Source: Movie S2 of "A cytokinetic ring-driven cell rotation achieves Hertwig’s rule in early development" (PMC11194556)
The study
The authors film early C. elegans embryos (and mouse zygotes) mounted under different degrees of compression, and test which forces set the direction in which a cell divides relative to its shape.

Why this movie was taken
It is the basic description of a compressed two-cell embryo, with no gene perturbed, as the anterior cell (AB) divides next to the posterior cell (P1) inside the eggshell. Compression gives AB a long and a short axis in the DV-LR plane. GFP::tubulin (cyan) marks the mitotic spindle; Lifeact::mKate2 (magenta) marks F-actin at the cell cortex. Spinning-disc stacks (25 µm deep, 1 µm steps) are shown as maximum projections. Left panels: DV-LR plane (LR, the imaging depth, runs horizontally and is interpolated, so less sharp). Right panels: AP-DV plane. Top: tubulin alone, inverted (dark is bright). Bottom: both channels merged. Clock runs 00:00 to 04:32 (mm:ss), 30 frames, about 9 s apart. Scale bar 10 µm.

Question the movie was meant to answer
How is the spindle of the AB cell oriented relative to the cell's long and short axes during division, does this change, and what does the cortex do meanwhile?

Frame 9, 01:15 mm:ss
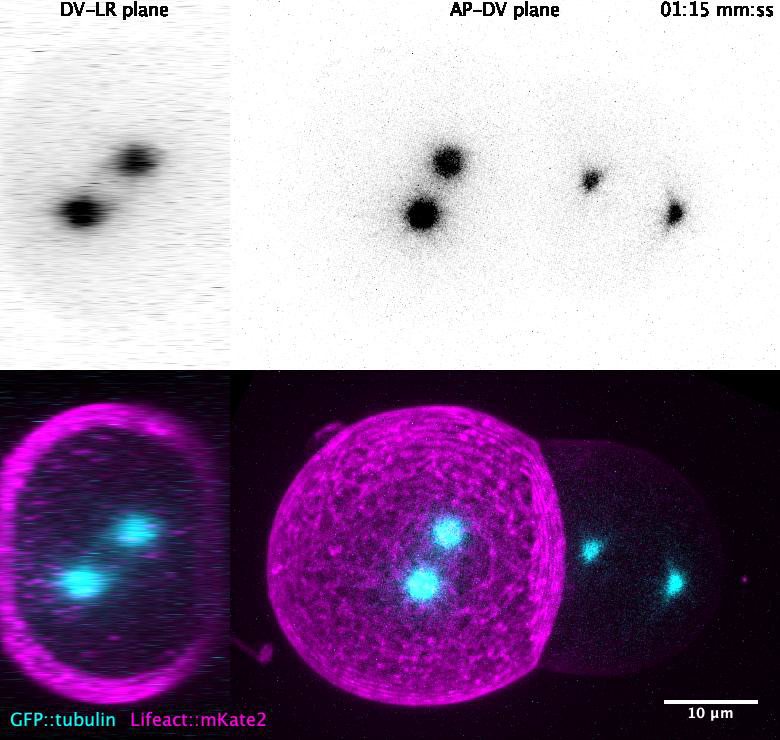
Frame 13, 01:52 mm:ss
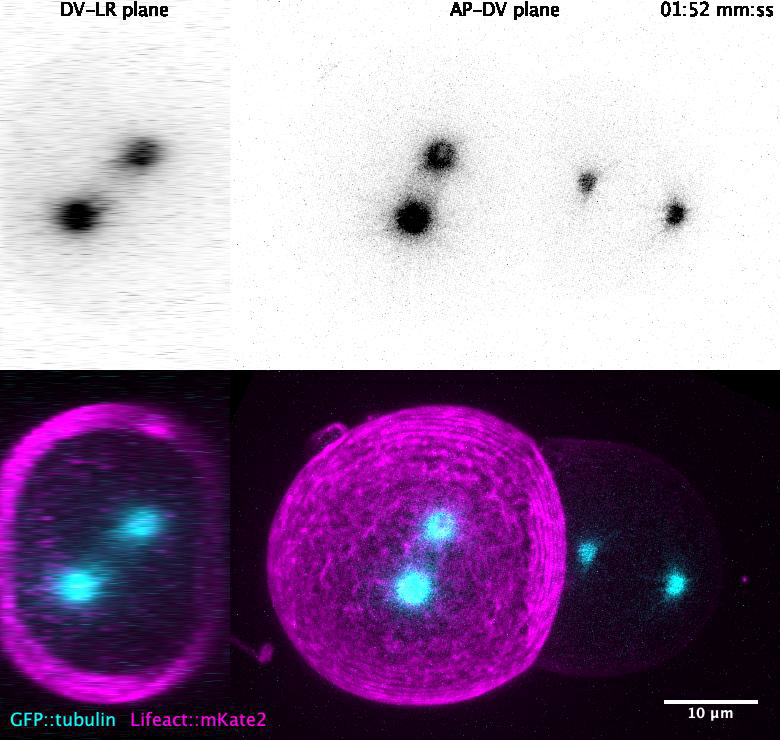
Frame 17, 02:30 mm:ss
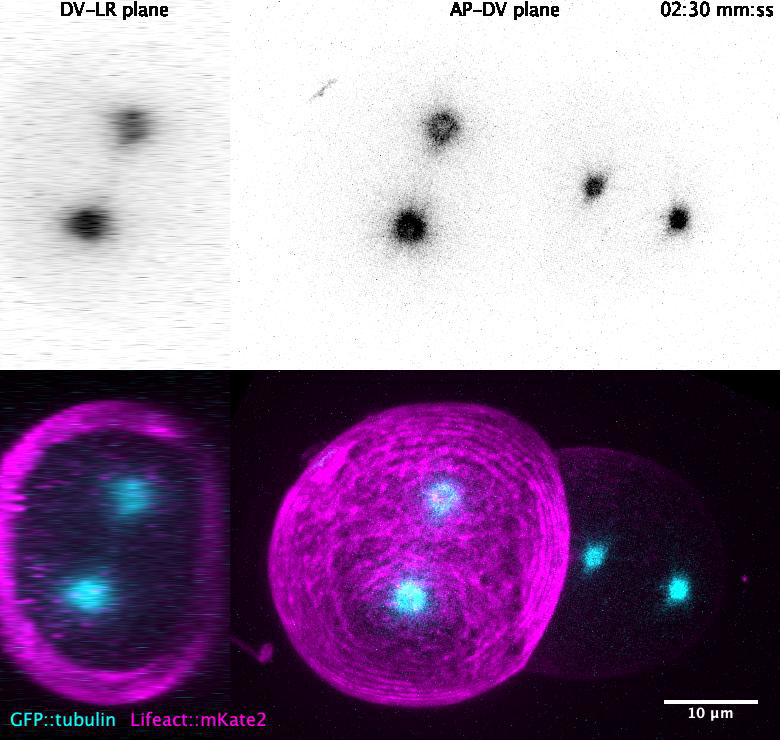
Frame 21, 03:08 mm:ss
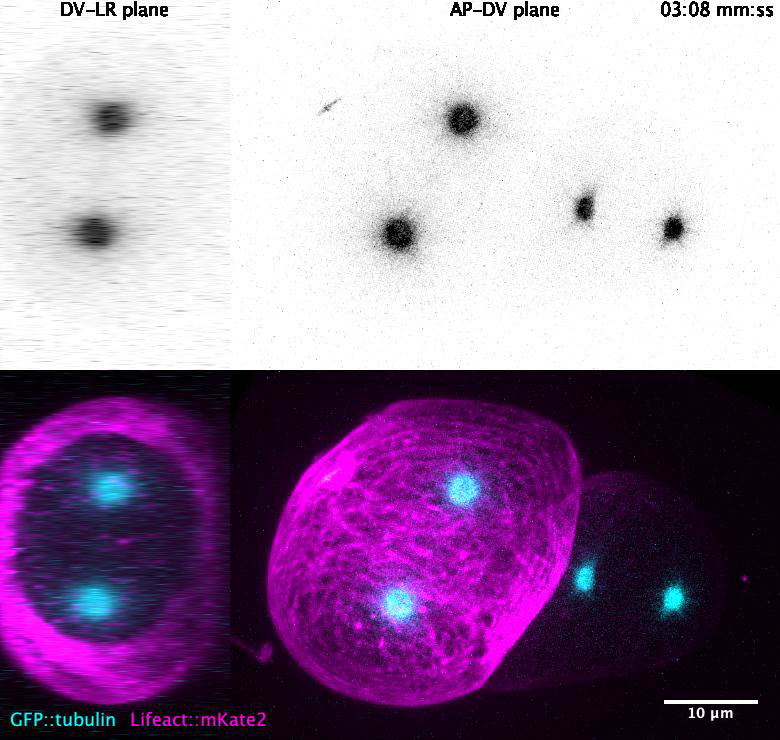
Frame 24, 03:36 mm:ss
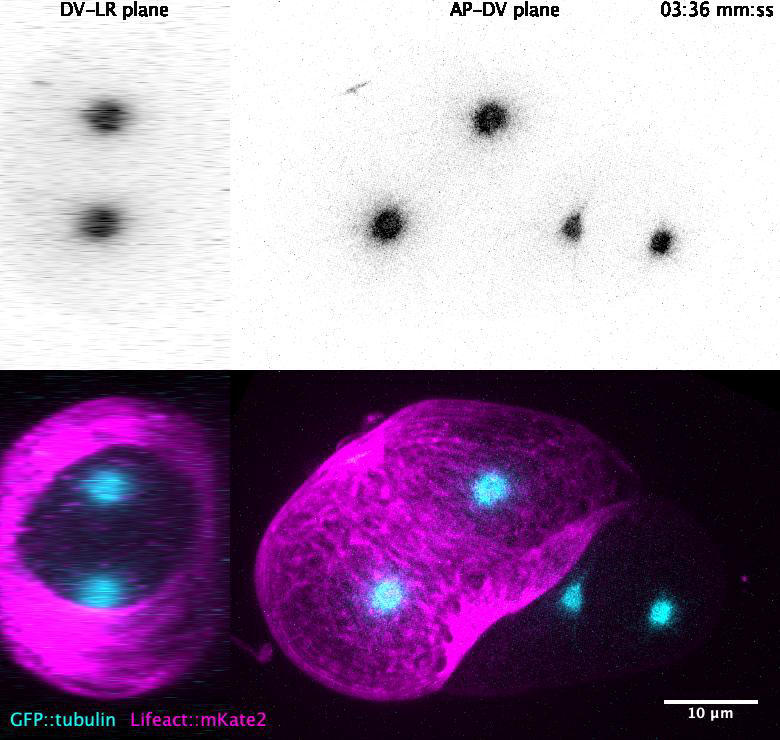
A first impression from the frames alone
AB's cortex rolls before an equatorial F-actin band can be recognised. Seen: directed DV streaming of F-actin starts at about 01:34 and peaks at 02:11-02:21. The poles are then only about 8-10 µm apart, the outline is unindented and the cortex is still a mesh. Streaks across the equator appear only from about 02:20-02:40, and opposed F-actin accumulations only by 03:36. By then the roll has nearly ended. Established: late-mitotic cortical flows are usually tied to equatorial RhoA and myosin activation. Inference: either the force generator is an early myosin/RhoA zone that Lifeact does not reveal, or a broad asymmetric cortical tension starts the roll and the ring is assembled from cortex already moving. The order constrains any model in which a mature ring drives the turn.

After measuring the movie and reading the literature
Cell rolls while its dividing ring is forming
In one squeezed two-cell worm embryo the front cell starts to roll inside its shell about 20-35 seconds before a gathering of actin at its equator can be measured, and longer before a band can be seen, which fits the gradual ring build-up that the source paper already describes.

When AB divides off-axis in a squeezed two-cell worm embryo, the whole cell rolls inside the shell until its spindle lies along the long axis. The first reader saw the roll begin while the cortex is still a mesh, and argued that this constrains models in which a mature ring does the work.

First, what cannot be tested: the cause. This movie has no myosin or RhoA marker, and the myosin movie S10 images one face only.

The order itself holds in this one embryo. Cortex tracking shows no directed motion until frame 10, a start at frames 10-12, and a peak of 15 µm/min at 02:11-02:21. Equator-parallel fibres come at frames 16-17. Two statements are too strong: at the first fibres the roll is half to two thirds done, and opposed ring edges are bright by frames 16-19, not 03:36.

Is equatorial F-actin really absent at the start? I followed strips of cortex as they moved and compared them with the same measurement in still frames. The equator-minus-pole difference is within noise at frames 11-12, marginal at 13 (0.07 against a largest null value of 0.065 among 25) and clear at 14-15 (0.13, 0.17; 7 of 7 equatorial strips up, 6 of 8 polar strips down at frame 15). So flow leads measurable F-actin by two or three frames, about 20-35 s. That favours the reader more than a first look at selected strips did. It is not proof of a ring-free start, since changes below about 6% would be missed. The spindle also turned about 16° before the cortex moved, so not all early spindle turning is the roll.

The source paper already describes this. Rotation starts during ring formation and ends before discernible ingression; angular speed peaks about 40 s before ring F-actin (Fig. 3); DV speed rises while NMY-2 ring intensity is near zero (Fig. S7). Its model invokes the emerging ring, with 14 NMY-2 divisions behind it, so no mature-ring model is being refuted. S10 shows motion before visible myosin, subject to its limited view. Uncompressed S1 shows no comparable early roll, though it has slow unexplained drift at its start. Rotational flow directly before ring formation in compressed one-cell embryos was published in 2019.

What is left is narrow: a short lag, in one embryo, between roll onset and detectable F-actin. The paper's fitted offset for early ring intensity leaves it open. I think a weak early ring zone is the likelier cause.

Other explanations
1. A broad tension asymmetry not tied to the ring starts the roll (about 12%). For: 2-3 frames of flow before F-actin is significant; in compressed one-cell embryos rotational flow comes directly before ring formation, with NMY-2, F-actin and active RhoA at the equator and on bulging surfaces. Against: F-actin noise is about 6%, so a small early zone would be missed; Fig. 3C shows some mean rise at onset.
2. Chiral torque (about 4%). For: PMC7394549 reports chiral flows in AB. Against: near-uniform roll, P1 turning the same way (Fig. S6B); final angles align with the long axis when compressed, n = 40, but not at AR ≥ 0.95 (Fig. 1). Not tested here.
3. Spindle pulling turns the cell (about 3%). For: the spindle turns about 16° at f4-10 before the cortex moves. Against: more LIN-5 pulling drives the spindle to the short axis in metaphase and anaphase rotation survives lin-5 perturbation.
4. Artefact (about 1%). A fixed outside speck stays put; display saturation is 0.7-1.4% of AB at f13-16.

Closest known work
PMC11194556 (source, opened): nearest. Same roll, same order (rotation during ring formation, ring peak later), plotted over many embryos. Left as new here: only a lag of 2-3 frames in one embryo between flow onset and measurable F-actin change, and bundling later still. PMC6803361 (Singh et al. 2019, opened in part): rotational flow directly before ring formation in compressed one-cell embryos, foci before linear fibres, flow front from bulged to flat cortex, RhoA sensor, less rotation after ect-2 depletion; differs in being P0. PMC7394549 (Pimpale et al. 2020, passages opened): chiral and net-rotating flows around furrow ingression; a later window. PMC7546906: search entry only. Schonegg et al. 2014: known only as cited in PMC6803361; search did not find it.

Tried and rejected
Second-harmonic fit of the DV-LR outline: axis matched the equator from f10, but rigid rotation of the old pattern predicts the same sign and similar size at f11-13. My first estimate of an F-actin change at f12-13 came from selected strips; the null test moved it to f13-14. Automated spindle tracking fails in the DV-LR panel after f27. S10 speeds at 20-30 s hit the search limit or lost correlation and are not quoted.

